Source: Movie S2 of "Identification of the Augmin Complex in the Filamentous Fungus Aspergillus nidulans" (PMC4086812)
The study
Augmin is a multi-subunit protein complex known from animal and plant cells, where it works with spindle microtubules. The authors ask whether the filamentous fungus Aspergillus nidulans has such a complex, starting from an Aug6-like gene, and what it does in mitosis.

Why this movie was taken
To compare where candidate proteins and Aug6 are in living cells during mitosis. Five strains, one per row: Aug1, Aug2, Aug3, Aug4 or AN0286 tagged with mCherry, each also expressing Aug6-GFP. Columns: mCherry (grey), Aug6-GFP (grey), merge (mCherry magenta, GFP green). Yellow arrows mark the location of the mitotic spindle. Granule signals are autofluorescence, seen with or without the tags. Spinning-disc confocal, 24°C, minimal medium, one image every 15–30 s depending on the row; each row has its own clock, starting at 0 s. Rows differ in length: by the last frame (400 s) the Aug2, Aug3 and Aug4 panels are black because those recordings have ended. Scale bar 2 µm.

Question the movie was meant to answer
Where and when does each mCherry-tagged protein appear, and how does this compare with Aug6-GFP in the same cell?

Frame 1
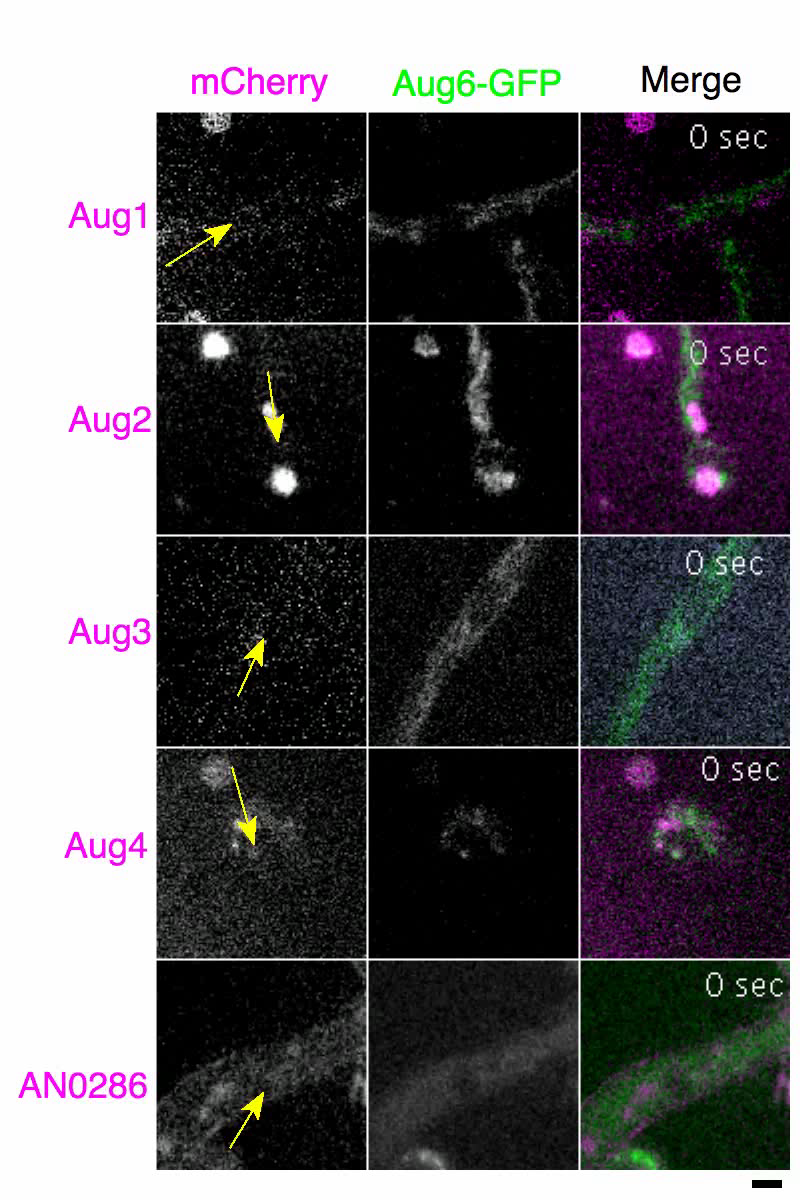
Each strain is a hypha or young cell of *Aspergillus nidulans*, whose several nuclei share one cytoplasm. Its spindles form inside the nuclear envelope between spindle pole bodies, and in this fungus the nuclear pores partly disassemble at mitotic entry, so proteins can mix between nucleus and cytoplasm (PMC4492595). In animals and plants, augmin binds existing spindle microtubules and recruits γ-tubulin, so that new microtubules branch from them. Subunits of one complex should therefore reach the spindle together. The experiment tests whether each candidate gathers at the same place and time as Aug6.

At 0 s the Aug4 strain alone already holds a compact Aug6 focus, at the rim of a dark area that could be its nucleus. A faint Aug4-mCherry spot lies at the same place, while the brighter granules beside it carry no GFP, so this is probably a spindle pole body beginning to load both proteins. The other four strains show no distinct Aug6 focus and are probably in late interphase or just before spindle assembly. Their weak GFP signal extends along the hyphae. It almost vanishes at the arrowed site in the Aug1 and Aug2 strains, perhaps where a nucleus excludes Aug6, though no nuclear marker confirms this. Aug1- and Aug3-mCherry barely exceed noise, whereas the AN0286 strain has a weak, patchy signal through the hypha. The bright bodies in the Aug2 strain are most likely autofluorescent and say little about either protein.

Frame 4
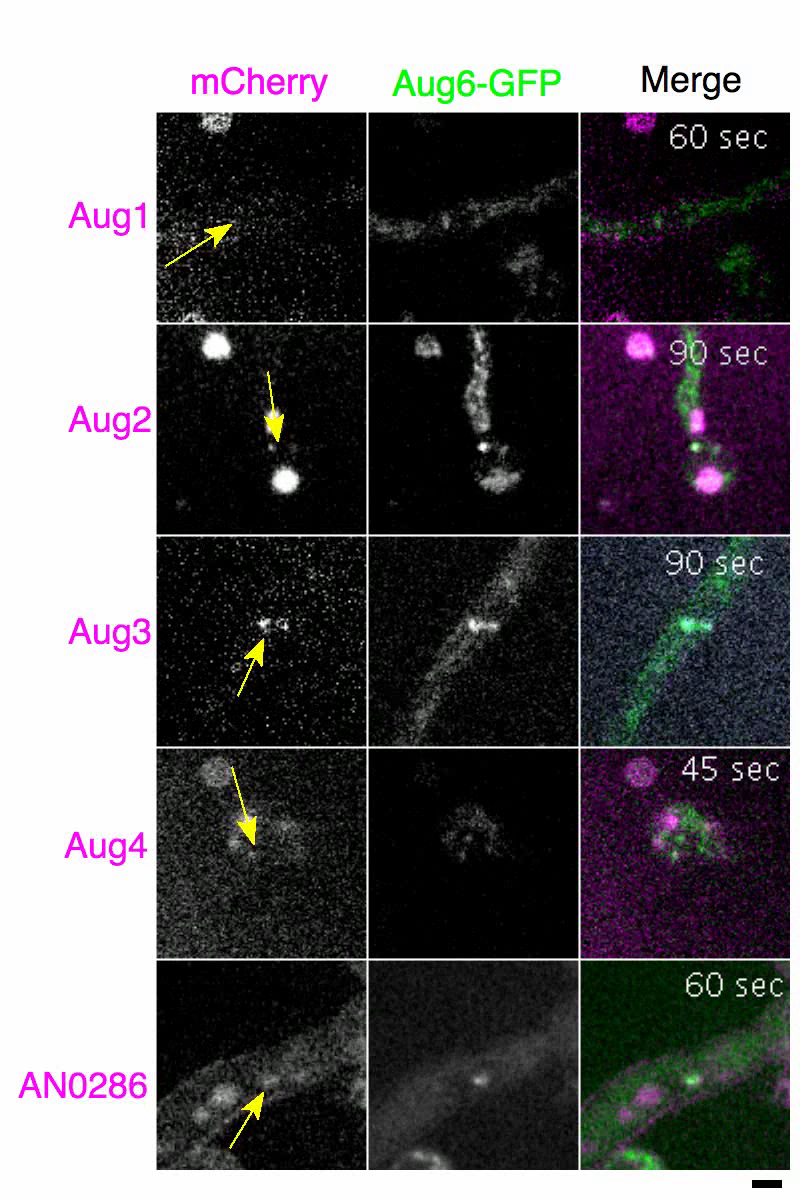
Aug6 is now gathering from the cytoplasm at mitotic sites, and several candidates join it there, as expected of subunits of one complex. In the Aug3 strain, a faint Aug6 focus at 30 s becomes a short bar by 60 s and a roughly 2 µm, unevenly bright bar by 90 s, with Aug3-mCherry clear on it from 60 s. Aug6 and Aug3 are probably loading onto microtubules as the spindle assembles and lengthens, though without a tubulin marker, the poles cannot be separated from the microtubules between them.

Aug6 forms a compact focus in the AN0286 strain by 20 s, and a weak AN0286-mCherry spot accompanies it there through 60 s. In the Aug2 strain Aug6 appears as a pair of foci only 1.1 µm apart by 30 s and about 1.4 µm by 90 s; they take turns being the brighter, and Aug2-mCherry shows at the brighter one at 30 and 90 s. This suggests that the young spindle is tilting through the focal plane. In the Aug1 strain, Aug6 refills the earlier dip at 40–60 s as a small focus forms within it, which fits a nucleus being entered, while Aug1-mCherry stays within noise. In the Aug4 strain the first Aug6 focus strengthens to 30 s and dims at 45 s as a faint second one appears 1.2 µm away, so its two poles may already be separate; weak Aug4-mCherry stays at the first.

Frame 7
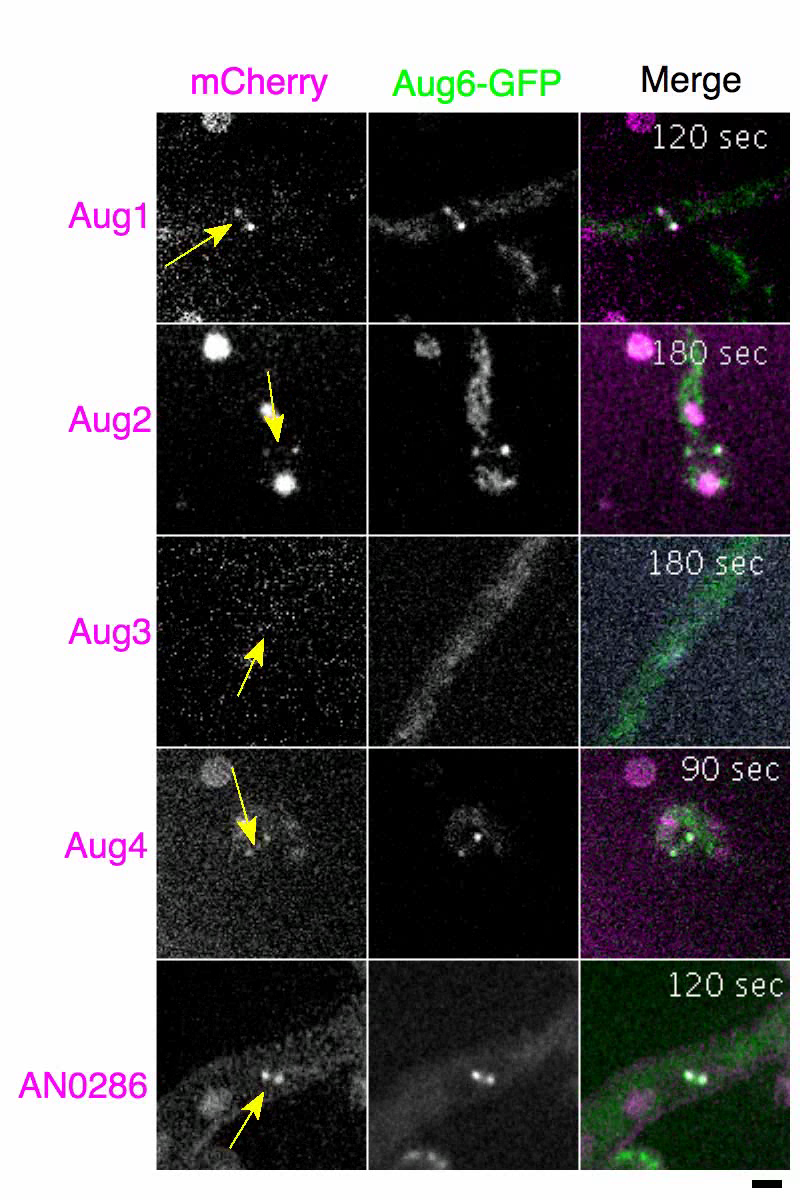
Aug6 and its candidate partners are now concentrating at the two ends of short bipolar spindles, and in the Aug3 strain they have already left. In the AN0286 strain, the single Aug6 focus resolves into two about 0.7 µm apart by 80 s and 1 µm by 120 s, with AN0286-mCherry at both from 80 s, so AN0286 behaves like a complex member, though colocalization alone does not prove binding. The Aug1 strain has an Aug6 pair by 80 s, 1.4 µm apart by 120 s, and Aug1 is clear at both from 100 s. Aug2 likewise marks both foci of its pair at 120 s, as these spread from about 1.4 to 1.9 µm. In the Aug4 strain the pair is about 1.5 µm apart and Aug4 sits at both foci at 75 and 90 s. The bright spots are very probably at the spindle poles, where many microtubule minus ends gather: in this study's companion recording of Aug6 with γ-tubulin, the paired Aug6 foci coincide with the two γ-tubulin spots.

In the Aug3 strain, the bar is brightest at its two ends in both channels. These bright ends are 1.9 µm apart at 120 s and 2.6 µm at 150 s, when the whole bar spans about 3 µm. It is gone in both channels by 180 s, while cytoplasmic Aug6 remains. This fits spindle elongation followed by rapid release in anaphase, although the spindle could have left the focal plane.

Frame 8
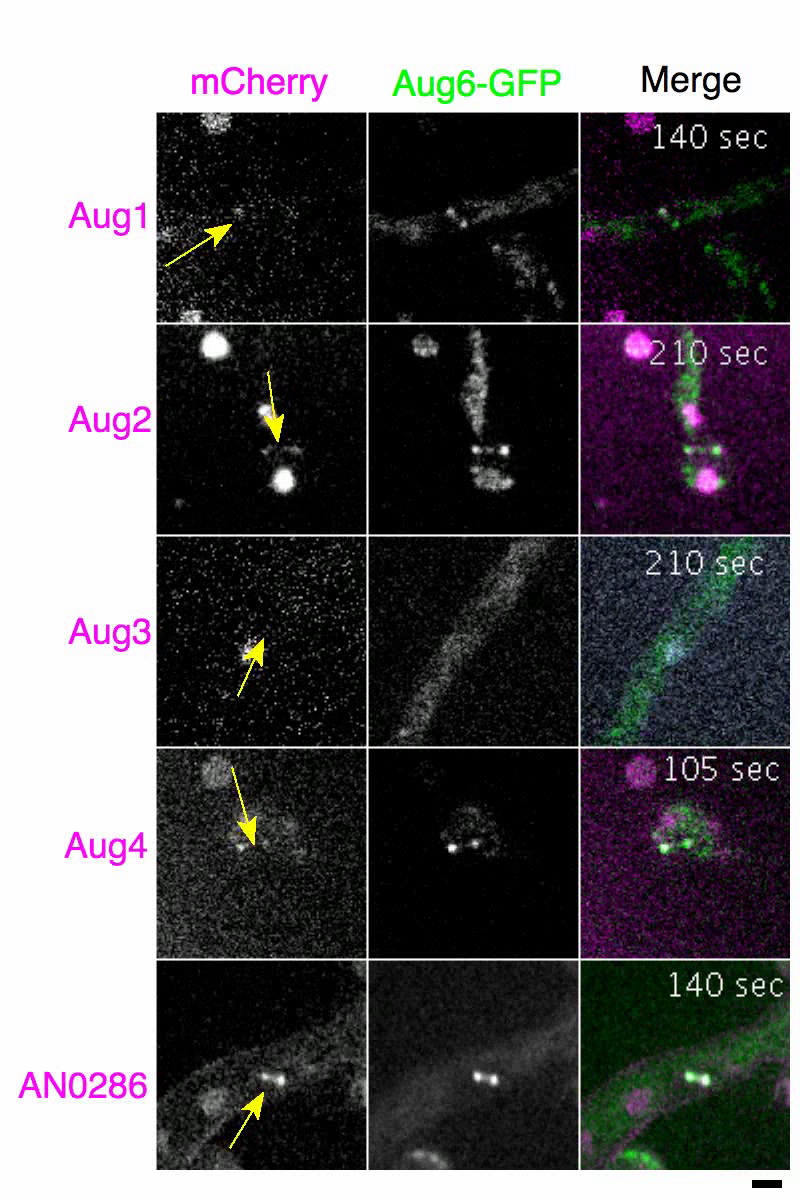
Aug6 and its candidate partners are holding at the ends of short spindles and, in some strains, filling in between them, which places them along microtubules as well as near the poles. In the AN0286 strain, both proteins brighten together and a stronger bridge joins the two foci, now about 1.2 µm apart. In the Aug2 strain, the Aug6 foci stay about 1.9 µm apart while Aug6 between them roughly doubles, and weak Aug2-mCherry lies at both foci and trails inward from them. Aug4-mCherry is still at both Aug6 foci and is now stronger at the outer one, as Aug6 is; that pair keeps its spacing but swings by about 30°, probably because the spindle is swivelling in the cytoplasm.

In the Aug1 strain, both Aug6 foci fade and Aug1 remains barely visible at one, through either early release or a focus shift. The new mCherry patch in the Aug3 strain has no Aug6 counterpart, so it is more likely an autofluorescent granule than Aug3 returning to a spindle.

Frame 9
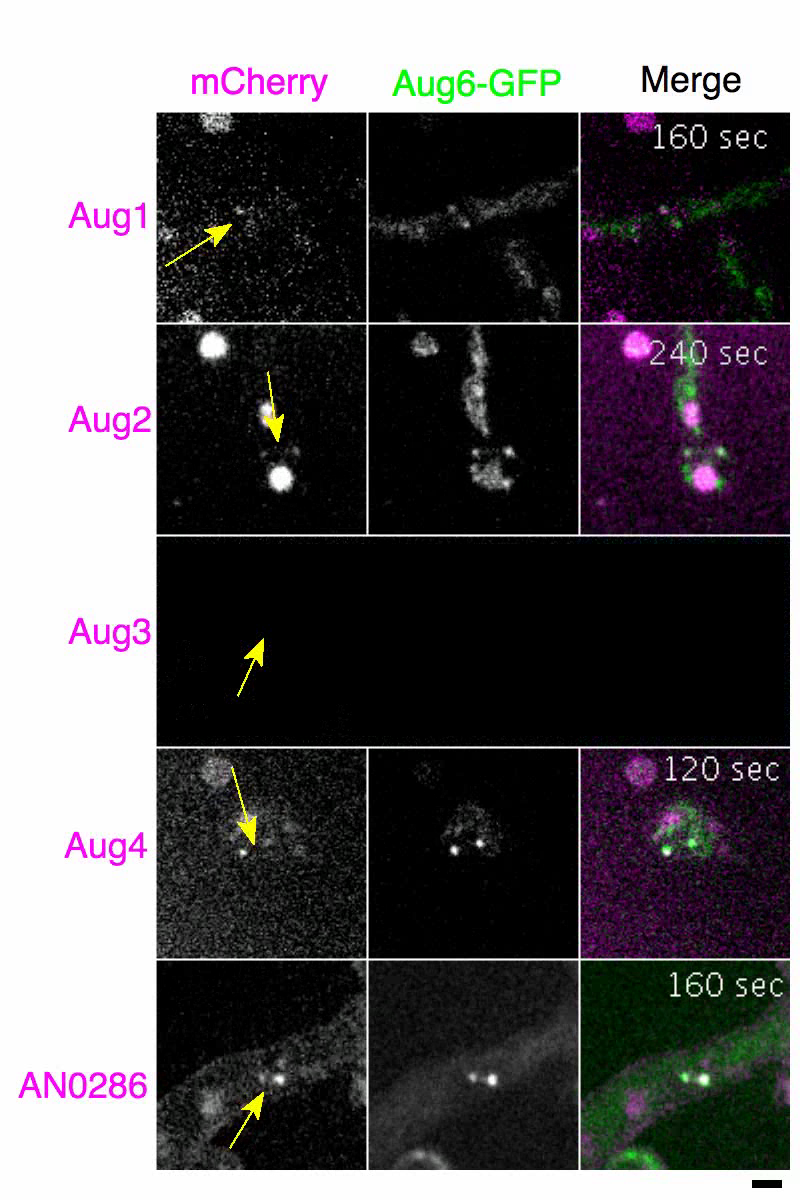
Aug6 is clearing from between the paired foci while staying at the foci, so the near-pole pool outlasts the bridge. In the Aug2 strain, the Aug6 bridge falls to about a quarter by 240 s, leaving slightly weaker foci, each still marked faintly by Aug2, that have moved from about 1.9 to 2.3 µm apart, so the spindle is lengthening as its middle dims. Cytoplasmic Aug6 changes little, so bleaching alone is unlikely. Midzone microtubules may be thinning or releasing augmin, but a tilt out of focus could contribute.

The AN0286 strain also loses most of its bridge, and its foci sit slightly farther apart, at about 1.3 µm. One focus is now dimmer than the other in both channels. That matched asymmetry supports AN0286 and Aug6 sharing a location, whether one end lost protein or left the focal plane.

Aug4 marks both foci of its pair, the outer more strongly, as they spread slightly from about 1.6 to 1.7 µm. In the Aug1 strain, both proteins are barely detectable, but faint Aug6 foci remain, about 1.5 µm apart, so release is not complete. The Aug3 recording has ended.

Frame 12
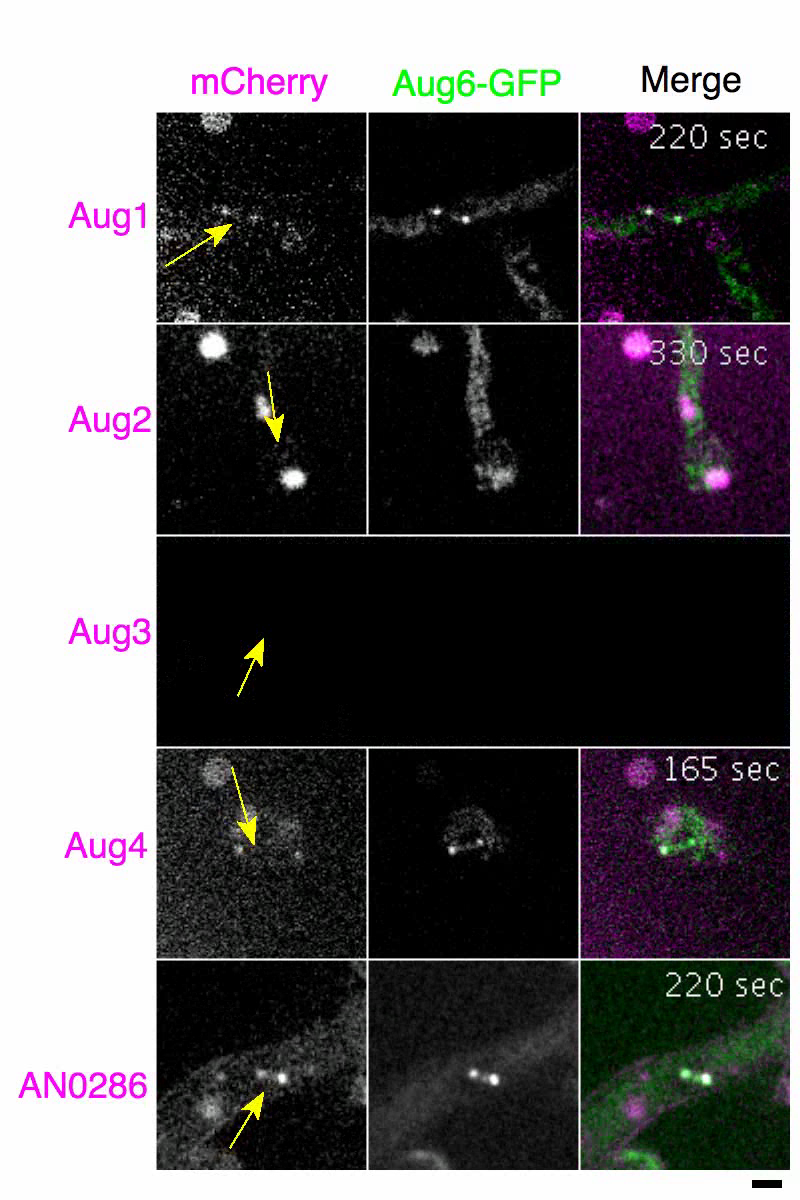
Aug6 stays at the near-pole foci as the Aug1 strain's spindle lengthens, consistent with anaphase beginning. Its foci sharpen and move apart steadily, from about 1.5 to 1.9 µm between 160 and 220 s, with Aug1-mCherry clear at both by 200 s. This recovery makes a focus shift the better explanation for the earlier fading than early release of Aug6. Spindle elongation usually involves microtubules sliding and growing in the midzone, which is not visible here.

In the Aug2 strain, one faint focus is left at 270 s and none at 300 s. Aug6 persists in the cytoplasm, and the dark area beside the spindle gains only slightly in signal. The loss follows a steady separation, from 1.1 µm at 30 s to 2.3 µm at 240 s, so release as the spindle enters rapid elongation is likely. The companion Aug6 and γ-tubulin recording supports this order: there Aug6 leaves the poles once they are more than about 2.3 µm apart, while γ-tubulin stays. Loss of focus remains possible.

Aug6 forms a thin line between the foci in the Aug4 strain by 165 s, probably marking spindle microtubules, as the foci reach about 1.9 µm apart; Aug4-mCherry is clear at the outer focus and very faint at the inner. The AN0286 foci reach only about 1.5 µm apart. The weaker one is regaining Aug6 ahead of AN0286, and this spindle remains short.

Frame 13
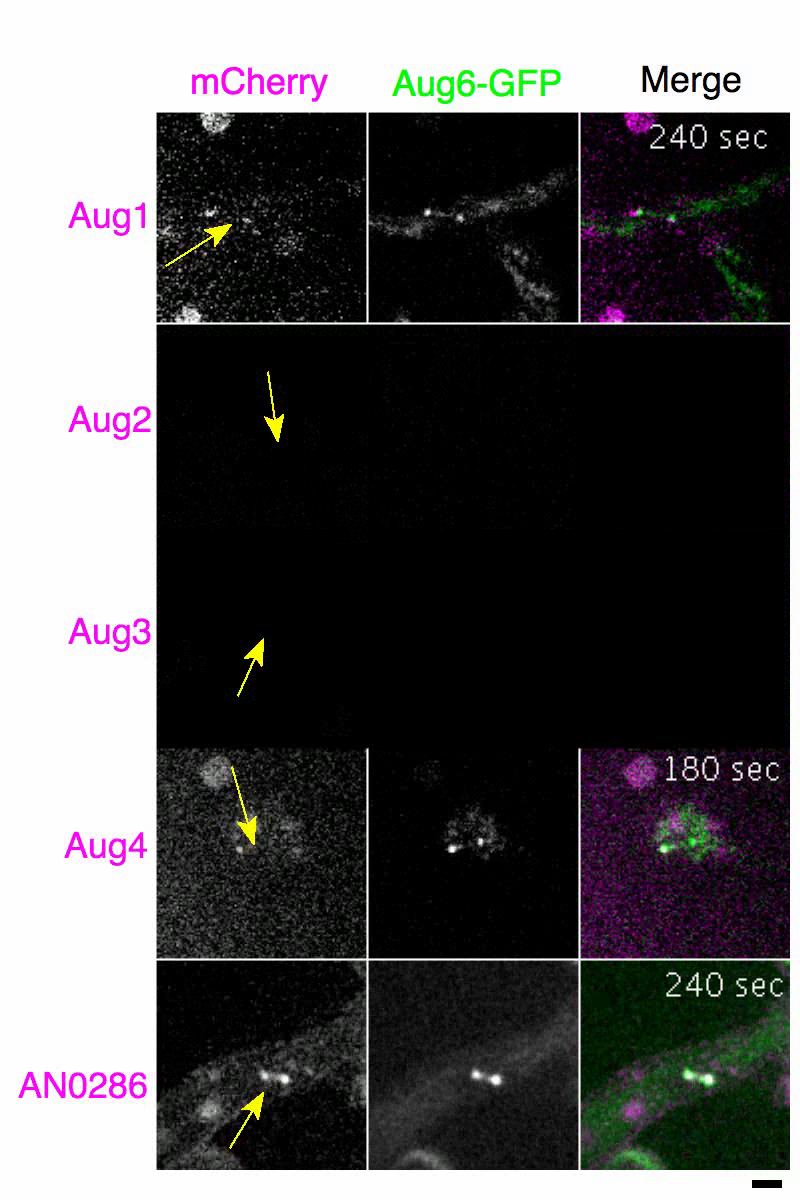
Aug6 and AN0286 are filling in along the AN0286 strain's spindle again: the weaker focus has recovered to near equality and the bridge strengthens, in both channels. The foci remain about 1.4–1.5 µm apart, so the spindle is not elongating over this interval. The earlier inequality and bridge dimming were therefore reversible, through focus shifts or exchange with cytoplasmic protein, and do not show a lasting withdrawal to the poles. The matched recovery strengthens the case that the two proteins share a complex.

In the Aug1 strain, the foci separate further, to about 2.2 µm, but dim, and the pair moves along the hypha. Faint Aug1 lies slightly ahead of Aug6 at the leading focus, probably because the spindle moved between channel exposures.

Aug6 loses about half of its thin line in the Aug4 strain while the foci hold just under 2 µm apart, with Aug4 still at the outer one. The Aug2 recording has ended without its spindle signal returning.

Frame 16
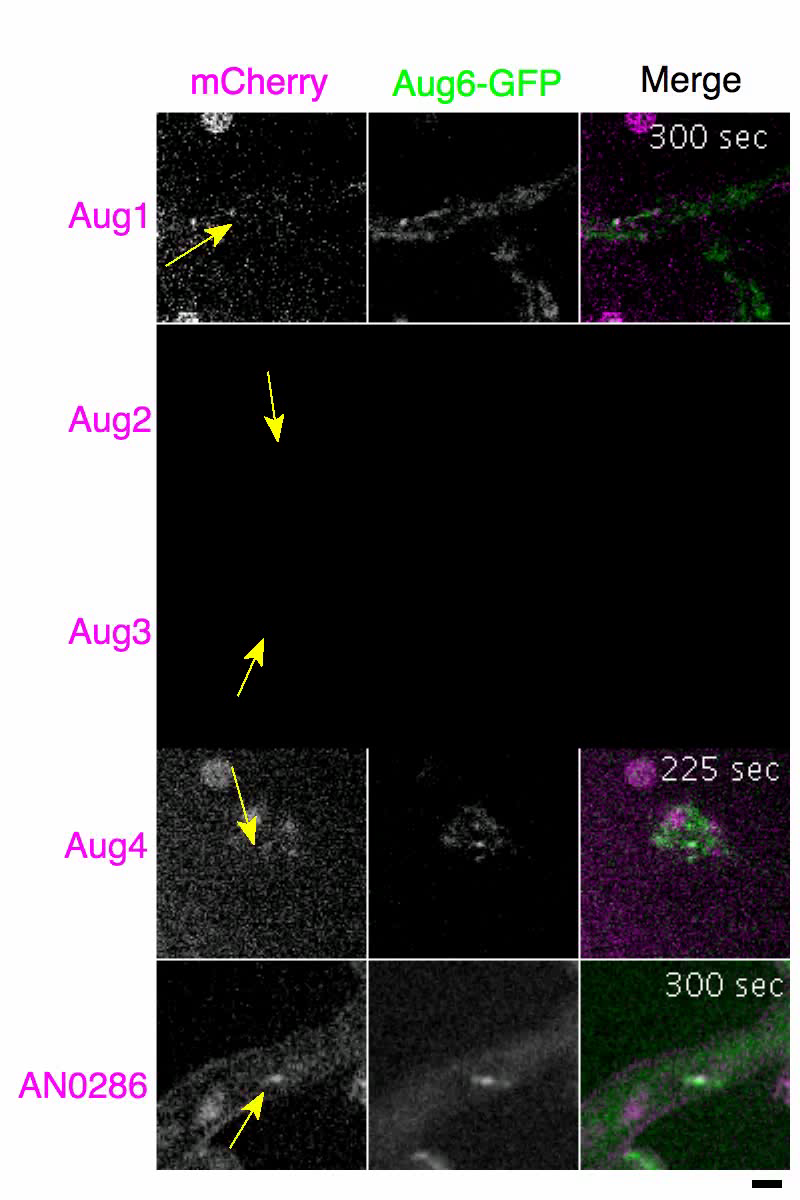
Aug6 and AN0286 are leaving the pole-proximal foci and gathering toward the middle of the AN0286 strain's spindle, probably as anaphase begins. The two foci, joined by their bridge and about 1.5 µm apart, persist to 260 s; they merge into a continuous Aug6 bar by 280 s, which becomes a bright centre with faint tails spanning almost 3 µm by 300 s. AN0286-mCherry follows at lower intensity, as a faint bar along the Aug6 bar at 280 s and a brighter spot with the Aug6 centre at 300 s. This would fit both proteins associating with midzone microtubules as the spindle lengthens, but pole and tubulin markers are absent, and tilting could contribute.

In the Aug1 strain, Aug6 at the foci sinks close to cytoplasmic level at 260–280 s, with Aug1 on a faint spot at 280 s. At 300 s a leading Aug6 focus is clear again and a thin Aug6 line trails behind it. Aug1 marks the focus and a second spot about 2.6 µm away near the end of that line, so release is incomplete, elongation probably continues and some of both proteins lies along the elongating spindle.

The outer Aug6 focus in the Aug4 strain, with its Aug4 signal, disappears by 210 s; the remaining focus becomes a dim short bar by 225 s. Either the spindle tilted out of focus or these proteins are redistributing and being released.

